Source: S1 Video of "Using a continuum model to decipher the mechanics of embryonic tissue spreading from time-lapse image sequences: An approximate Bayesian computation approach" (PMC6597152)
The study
The authors combine time-lapse imaging of Xenopus laevis animal cap ectoderm explants of different sizes with a mathematical model, to estimate mechanical properties of the tissue.

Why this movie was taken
It illustrates the image analysis on one explant, cut from an embryo at about Stage 10 and cultured on a fibronectin-coated substrate. No perturbation is mentioned. Top left: brightfield stereoscope view from above; only the pigmented apical surface of the epithelial layer is visible. Bottom left: tissue boundary found by software. The other panels are maps computed from pigment pattern by elastic registration of image pairs 25 min apart: x-strain, y-strain and xy-strain (red positive, blue negative, white zero; scale -0.15 to 0.15) and density ratio (earlier density divided by later; above 1 means local density falls). Images every 5 min; the printed clock runs from 0 to 570 min. Scale bar 500 µm. The bright vertical lines are not explained.

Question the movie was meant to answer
How do the explant's outline, local strain and local density behave over time, and are they uniform across the tissue?

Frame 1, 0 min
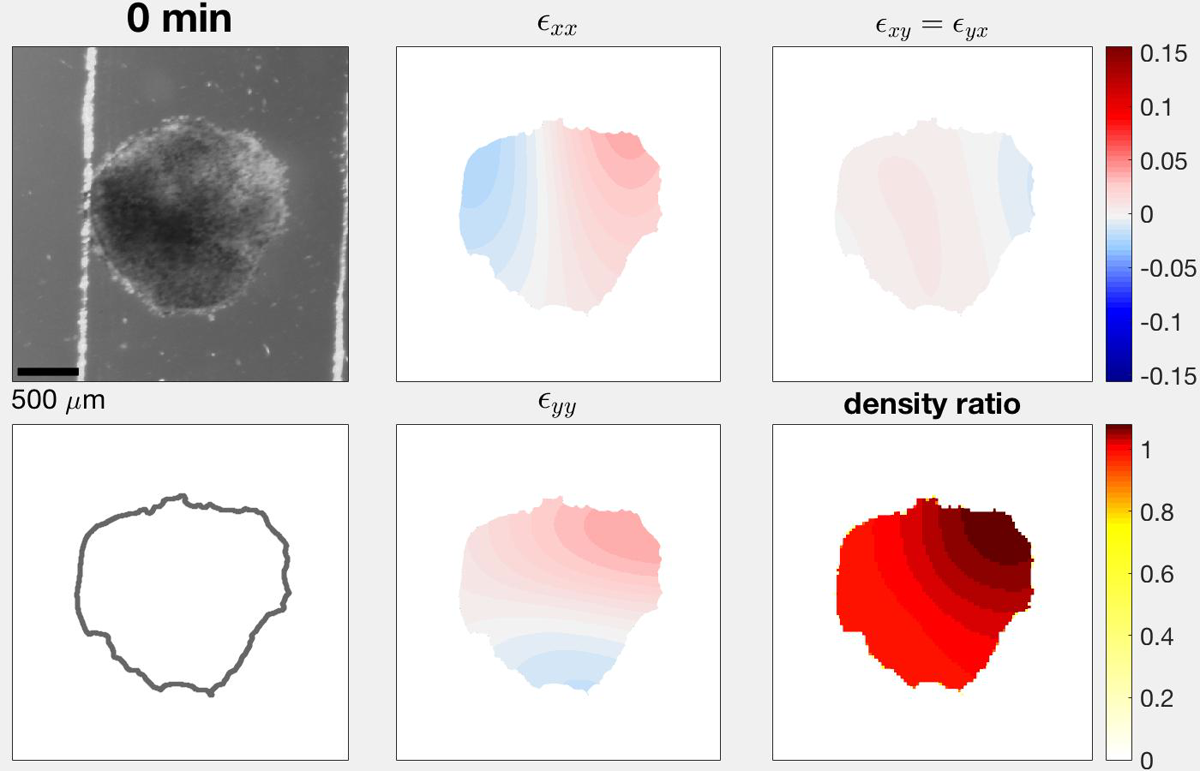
The system is a piece of Xenopus gastrula ectoderm, the animal cap: a superficial epithelium, joined by apical junctions and carrying the egg's pigment, over deep cells. In the embryo this tissue thins and spreads by epiboly. From other work, deep cells grip fibronectin through integrins and crawl outward at the margin, while cell junctions and actomyosin transmit and resist the pull. Spreading therefore sets edge traction against tissue stiffness, contractility and substrate adhesion, the balance the model is meant to estimate. Only the epithelium's apical surface is visible, so the deep cells' part must be inferred.

The explant is now a compact, irregular sheet about 1.6 mm across, and it is already deforming unevenly. The paler-pigmented sector at upper right is stretching along both axes by a few percent per 25 min, and its density ratio exceeds 1, so it is losing density. The left margin is shortening in x and the lower margin in y, where density is nearly steady or rising slightly; shear is close to zero throughout. One sector probably attached or began spreading first, although relaxation of a curled, freshly cut cap could look similar. The darker pigment elsewhere may reflect less spread apical surfaces, thicker tissue, or simply inherited pigment.

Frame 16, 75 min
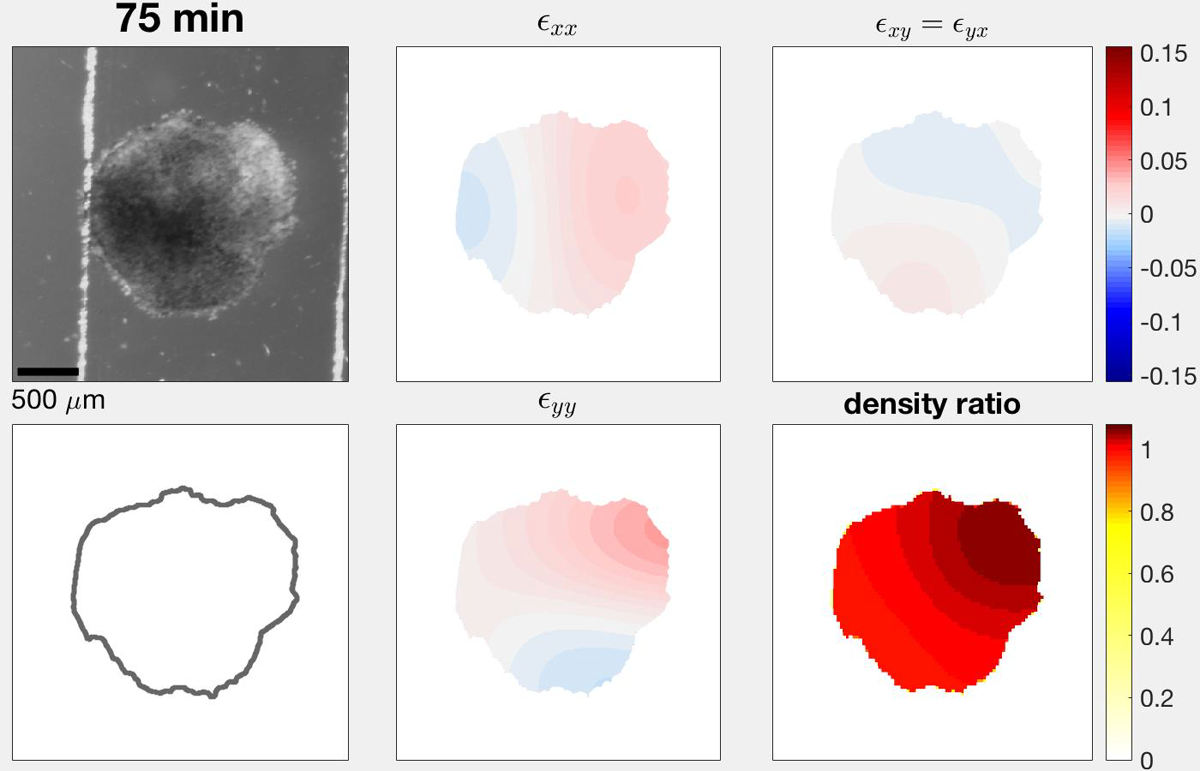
The explant is spreading slowly and lopsidedly, with the paler upper-right sector still doing most of the work. That margin has advanced by some 70 µm, against little change at the lower edge, and a shallow notch has deepened between the advancing lobe and the lagging lower tissue. Pigment in the sector looks sparser, as expected if apical surfaces are widening, and its density ratio stays above 1.

The stretch strengthened until about 25 min, then eased. It remains biaxial, with shear weak and shifting in sign, so the sector is mainly enlarging rather than shearing.

The left side still shortens in x although its outline has edged slightly outward. Probably the expanding sector pushes on less active neighbours through cell junctions, or deep cells extend the edge beyond the tracked epithelium; smooth registration could exaggerate this balance. Outward margin movement favours active spreading, but the easing also fits relaxation of a freshly cut cap.

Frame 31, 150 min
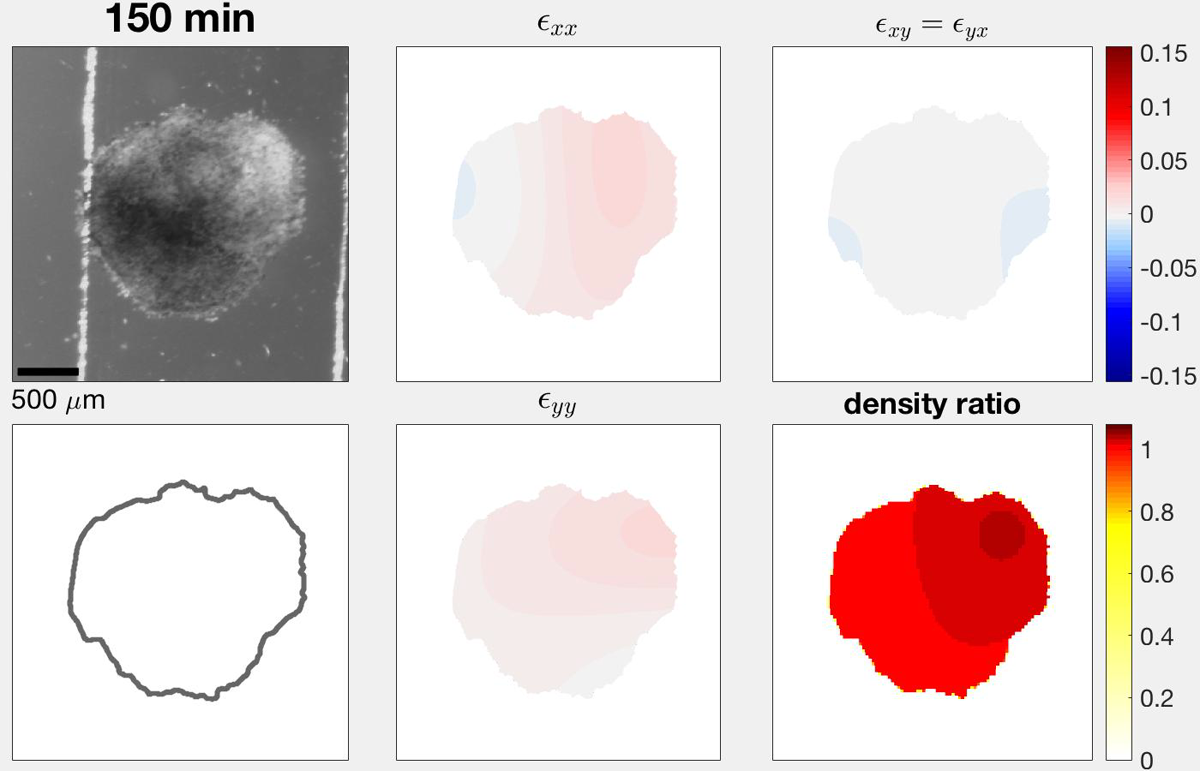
The explant keeps spreading, and its deformation is becoming gentler and more even. The upper-right margin has advanced roughly another 70 µm, much as in the previous interval, while the top and left edges gained only a few tens of micrometres. The sheet as a whole is slowing: it added about 0.2 mm² of area, against 0.3 mm² in the first 75 min. The notch below the lobe moves outward with its neighbours but stays about as deep. A general slowing is what relaxation of a freshly cut cap would give, yet the steady advance of the pale lobe favours continued local traction, probably by deep cells on fibronectin.

The paler sector is still losing density fastest, but less steeply: its peak ratio has fallen in small, uneven steps. Shortening in y at the lower margin disappeared within about 15 min and did not return, while x-shortening on the left has shrunk to a small patch. Less active tissue is therefore no longer being clearly compressed. Probably more of the margin has attached, or cell junctions now share the stretch over more of the epithelium. Shear remains near zero, and its shifting patches are too weak to interpret.

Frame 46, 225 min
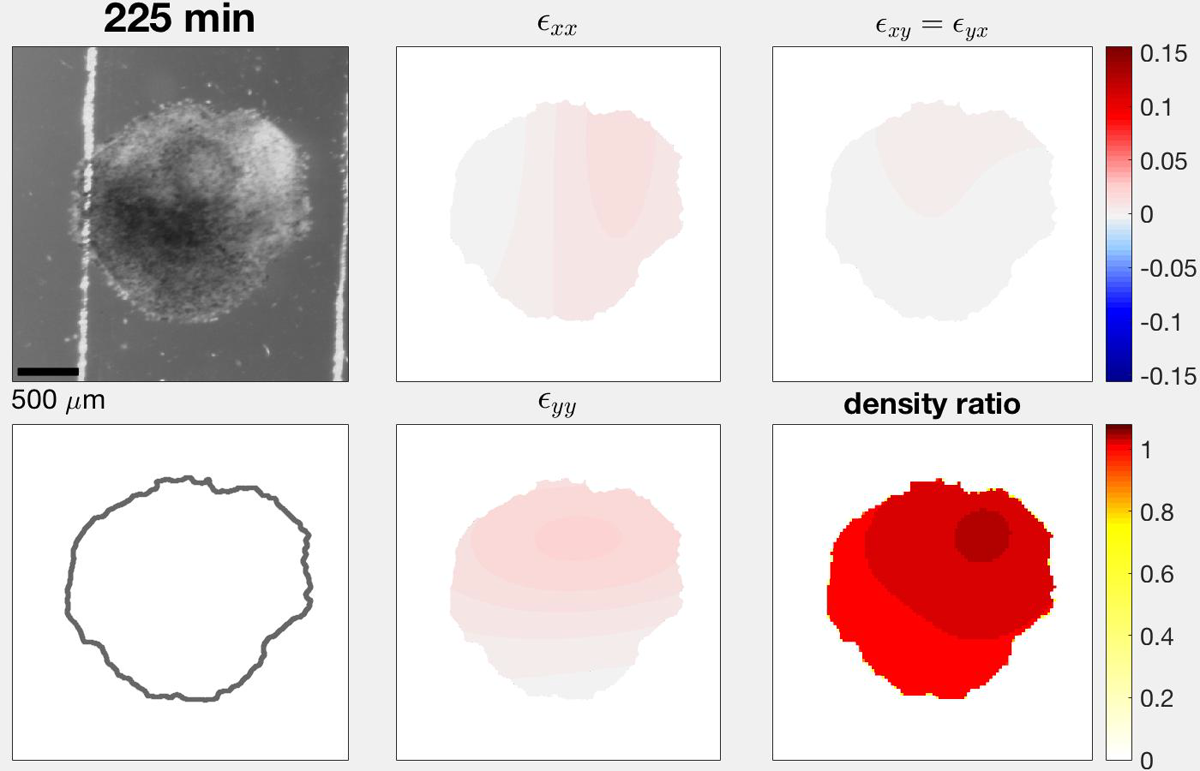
The explant is still spreading, but the pale upper-right epithelium has for the first time lost ground abruptly. Its edge advanced until 190 min, then snapped back by about 35 µm within 5 min, and a smaller step of about 20 µm followed at 210–215 min on the shoulder nearer the top. Pigment inside the sector moved inward with the edge, while fixed marks on the dish did not move, so the recoil is real. Probably part of the edge lost grip under tissue tension; actomyosin contraction is the alternative. The edge then resumed its creep.

The maps agree in timing. Around 175–190 min the upper right registered x-shortening and the lower right y-shortening, clearing by 195–200 min. Because maps exist from clock 0, each must compare its frame with one 25 min later, which places the movement at 190–195 min.

Elsewhere the right margin has gained about 50 µm and the top about 50 µm, while the lower edge has hardly moved. Stretch in y has become a broad band across the upper half, peaking inland of the margin, and x-shortening on the left has gone. Probably cell junctions carry edge traction into the epithelium. The dark lower-left tissue still loses little density, so it may be stiffer, thicker or simply pulled less.

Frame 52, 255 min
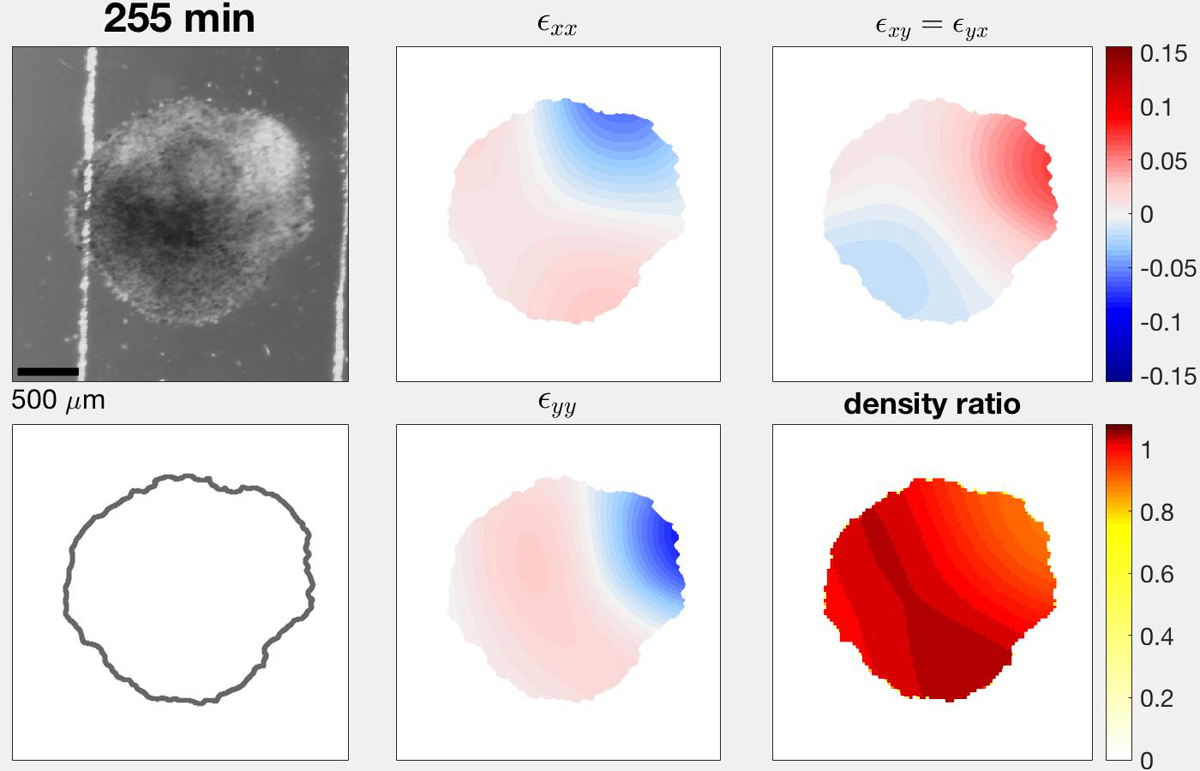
The explant is still creeping outward, but its most active region has reversed in the maps: the pale upper-right epithelium now registers as shortening and gaining density. Until 240 min it was still the sector losing density fastest. Weak y-shortening appeared at its margin at 245 min, and within 10 min both x and y were negative, with local density ratio down to about 0.85. Neighbouring tissue stretches and loses density in a diagonal band through the centre to the lower edge.

This is the pattern of 175–190 min again, but much stronger. That one preceded a real snap-back of the pale edge at 190–195 min, as expected if each map compares its frame with one 25 min later. The sector is therefore more likely about to pull in than pulling in now, and indeed its outline, like the right and lower margins, has only edged outward by perhaps 20–30 µm. An edge losing grip under tension, or actomyosin contracting the apical surfaces, would both shorten this sector while cell junctions stretch its neighbours. The x-shortening peak jumped from the right margin to the top in 5 min, so the exact place of the pull is less certain than its presence.

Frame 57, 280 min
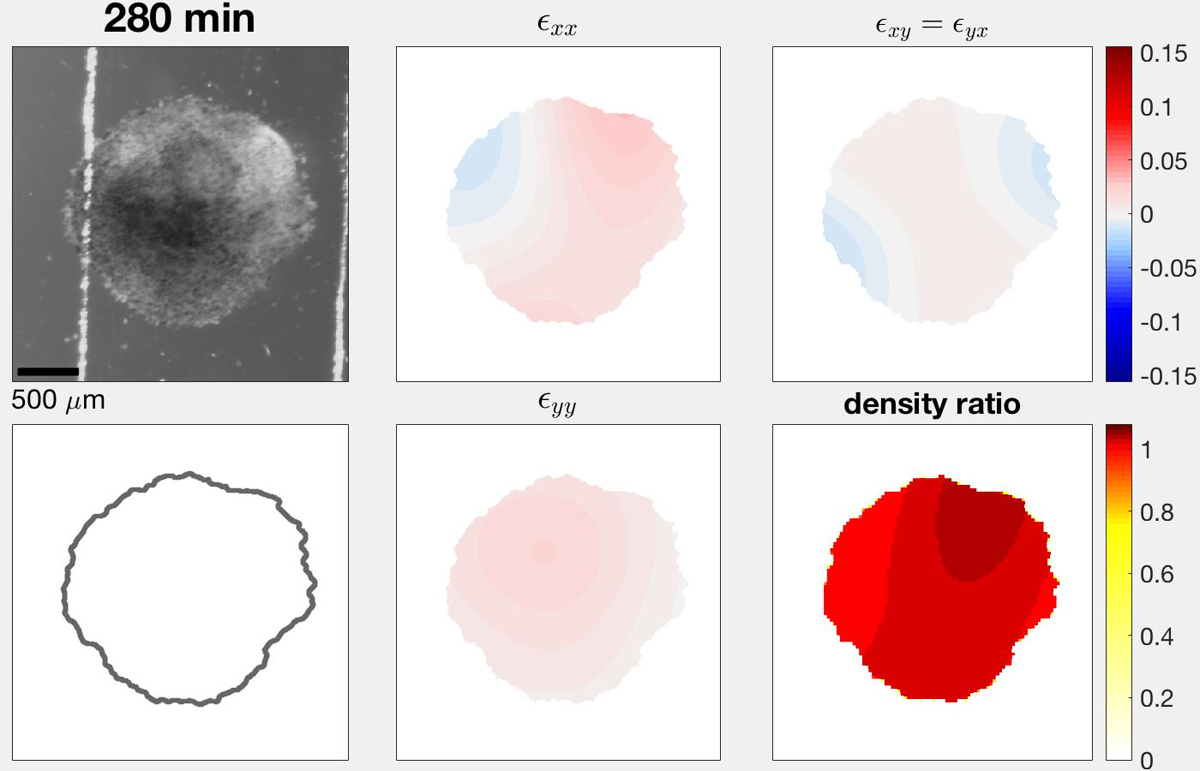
The pale upper-right epithelium has snapped back again, while the rest of the explant holds or creeps outward by about 10–20 µm. From 265 to 280 min its edge drew in by about 50 µm, first toward the top, then on the right flank, then between, and its bulging shoulder flattened. The image dimmed slightly at 270 min, but fixed marks on the dish did not shift, so the tissue itself moved.

Mapped shortening in this sector peaked near 260 min and faded, leaving weak, nearly uniform stretch by 280 min. Comparison of each frame with one 25 min later explains both its appearance near 245–250 min and its disappearance now.

Small spots of material just outside the retreating edge stayed where they were, some tens of micrometres beyond the epithelium. The recoil therefore left something attached at the old margin, perhaps deep cells or shed fragments. Probably the epithelium slipped back from its outermost contacts under tension, though actomyosin contraction or curling of the edge remain possible. The deep cells that could decide between these are hidden.

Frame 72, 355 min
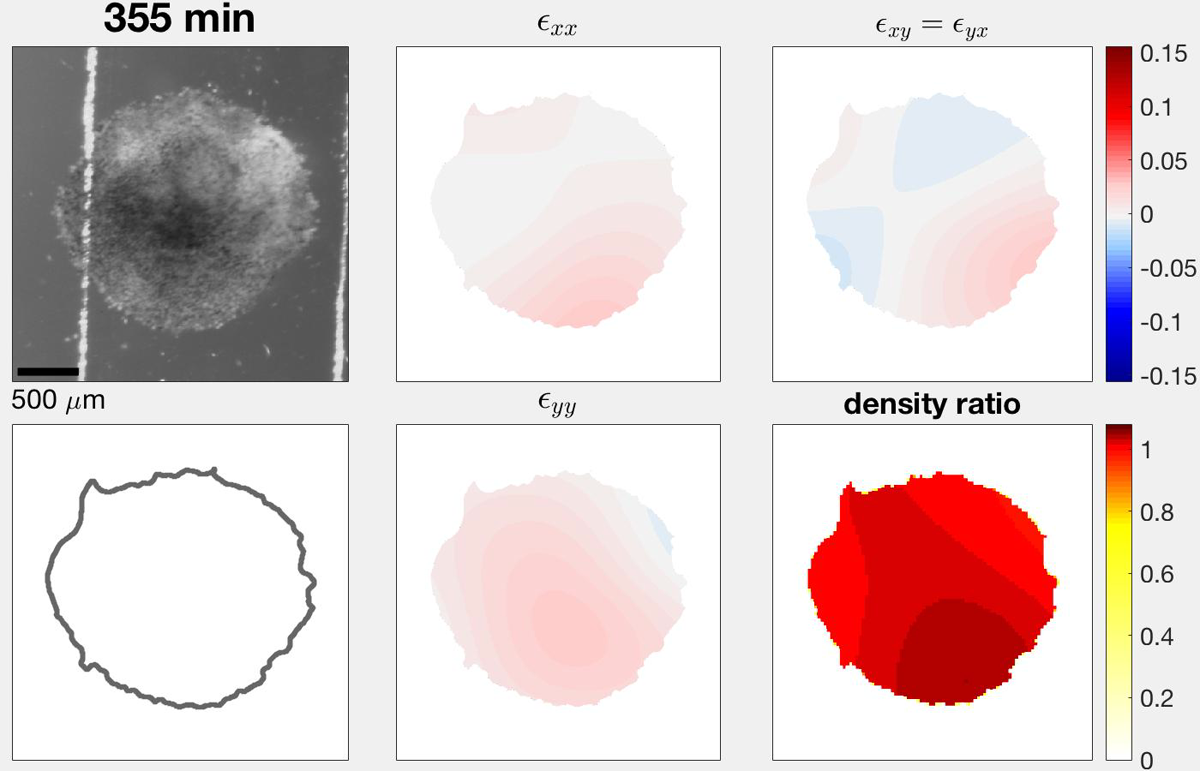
The pale upper-right epithelium keeps advancing and slipping back while the fastest thinning moves to other tissue. After 280 min its edge crept out and regained part of the lost ground, then snapped back by about 50 µm on its right flank by 310 min, and by about 45 µm on the shoulder at 345–350 min. Each time the sector mapped as shortening up to 25 min beforehand. Slow advance and sudden loss resemble stick–slip: tension probably builds as the edge is drawn out, until its contacts give way.

Density loss shifts from the upper centre at 320 min to the lower right by 340 min and the lower margin by 355 min, with stretch of only a few percent. The darkest central patch is also shrinking and lightening, as expected if apical surfaces widen. That weakens my earlier idea that the lower tissue is simply stiffer; changing traction fits better.

The traced outline becomes less reliable: between 305 and 310 min it jumps outward beside the left bright line, where the epithelium registers no matching stretch, and it begins to run ahead of the tissue in the lower-right notch, which is still present at 355 min.

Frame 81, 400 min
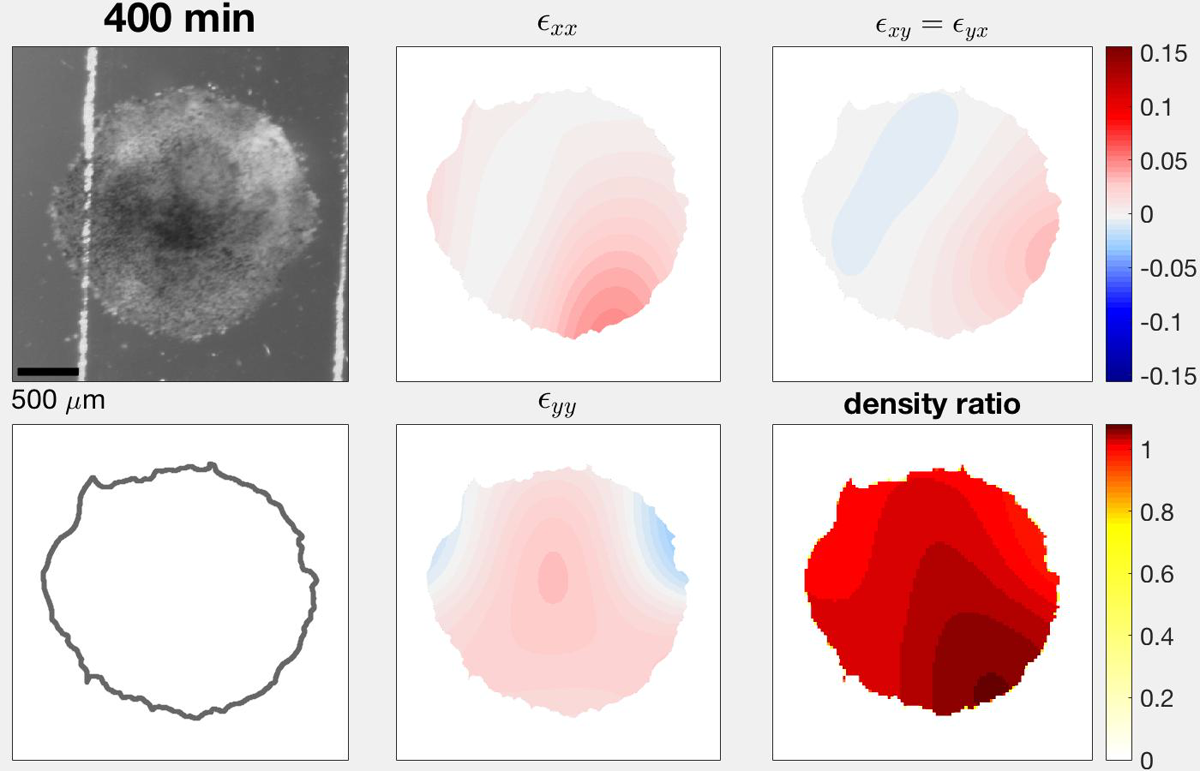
The explant is spreading mainly through its lower tissue, the part that lagged for the first few hours. The lower margin advances steadily, by roughly 65–80 µm, against about 20–40 µm elsewhere. Behind it the epithelium loses density ever faster: a small focus at 360 min widens, then peaks at the lower-right margin with a ratio at the top of the printed scale, about 1.07. Stretch there is greater in x, along the margin, than in y, as expected if an advancing front also lengthens. Probably deep cells now pull harder there, or adhesion resists less. This further weakens fixed stiffness as the reason for the early lag.

The pale sector slips again: at 375–380 min its right flank snaps back by about 50 µm, after weak x-shortening in the maps from 355 min. From 380 min the flank registers y-shortening instead, mostly with slight x-stretch, so its density stays nearly steady. As earlier shortening here has preceded a slip within 25 min, another is probably coming. The repeats in this one sector, while the lower margin advances smoothly, suggest locally weak grip or high tension rather than a contraction of the whole sheet.

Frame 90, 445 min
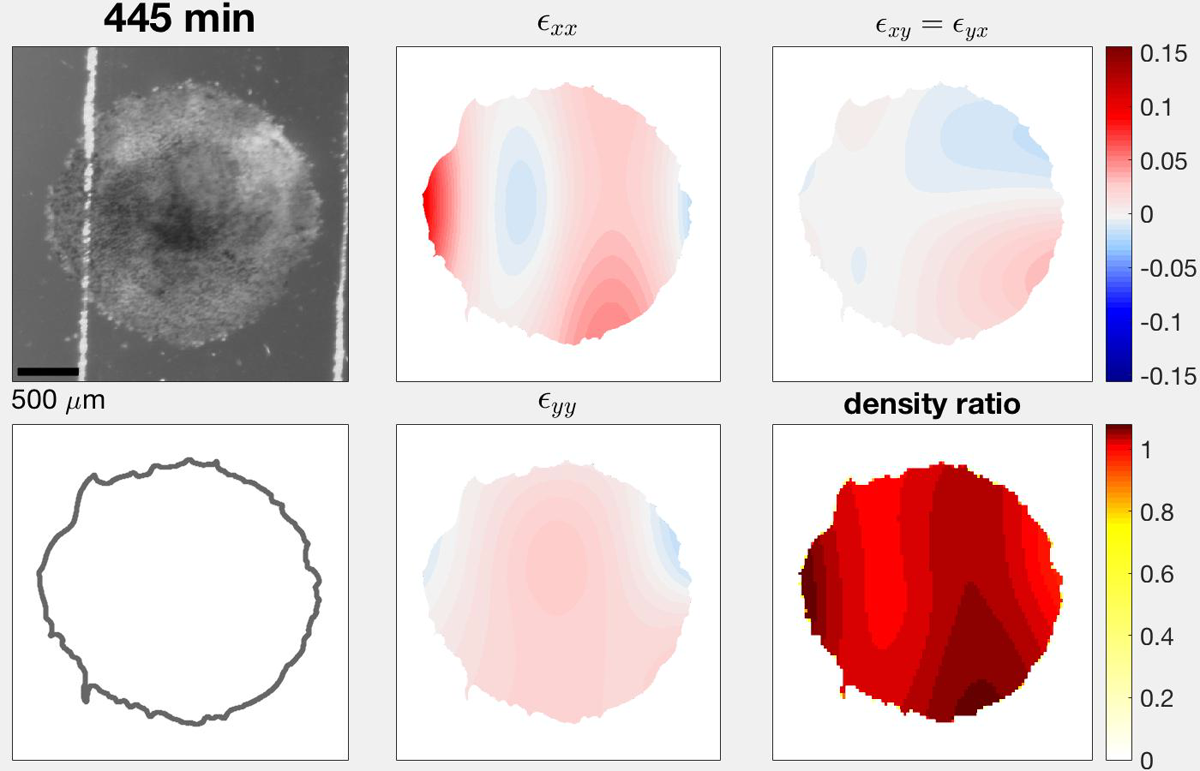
The explant is spreading more evenly: the lower margin gains about 50 µm, the top about 40 µm, the left about 30 µm and the right about 30 µm. The lower margin no longer leads so strongly. Its epithelium keeps losing density, but more slowly after about 415 min.

The pale shoulder snaps back by about 35 µm at 400–405 min, then creeps out again. The upper-right region that thins from 410 to 420 min and fades by 430 min is probably this renewed stretching after the slip. Weak y-shortening reappears at its flank by 440 min.

At the top and bottom right, tissue stretches more in x, along the margin, than in y, and shear has opposite signs in these two quadrants. That fits tissue fanning outward, its edge lengthening, rather than sliding sideways. Probably deep-cell traction is now shared around more of the margin. The dark centre keeps shrinking with modest y-stretch, so thinning is not confined to the edge.

Strong x-stretch at the left margin appears at 410 min, eases within 5 min and returns at 445 min. Such switching between largely overlapping comparisons, beside the bright line, suggests misregistration: pigment outside the line keeps moving outward at a constant pace.

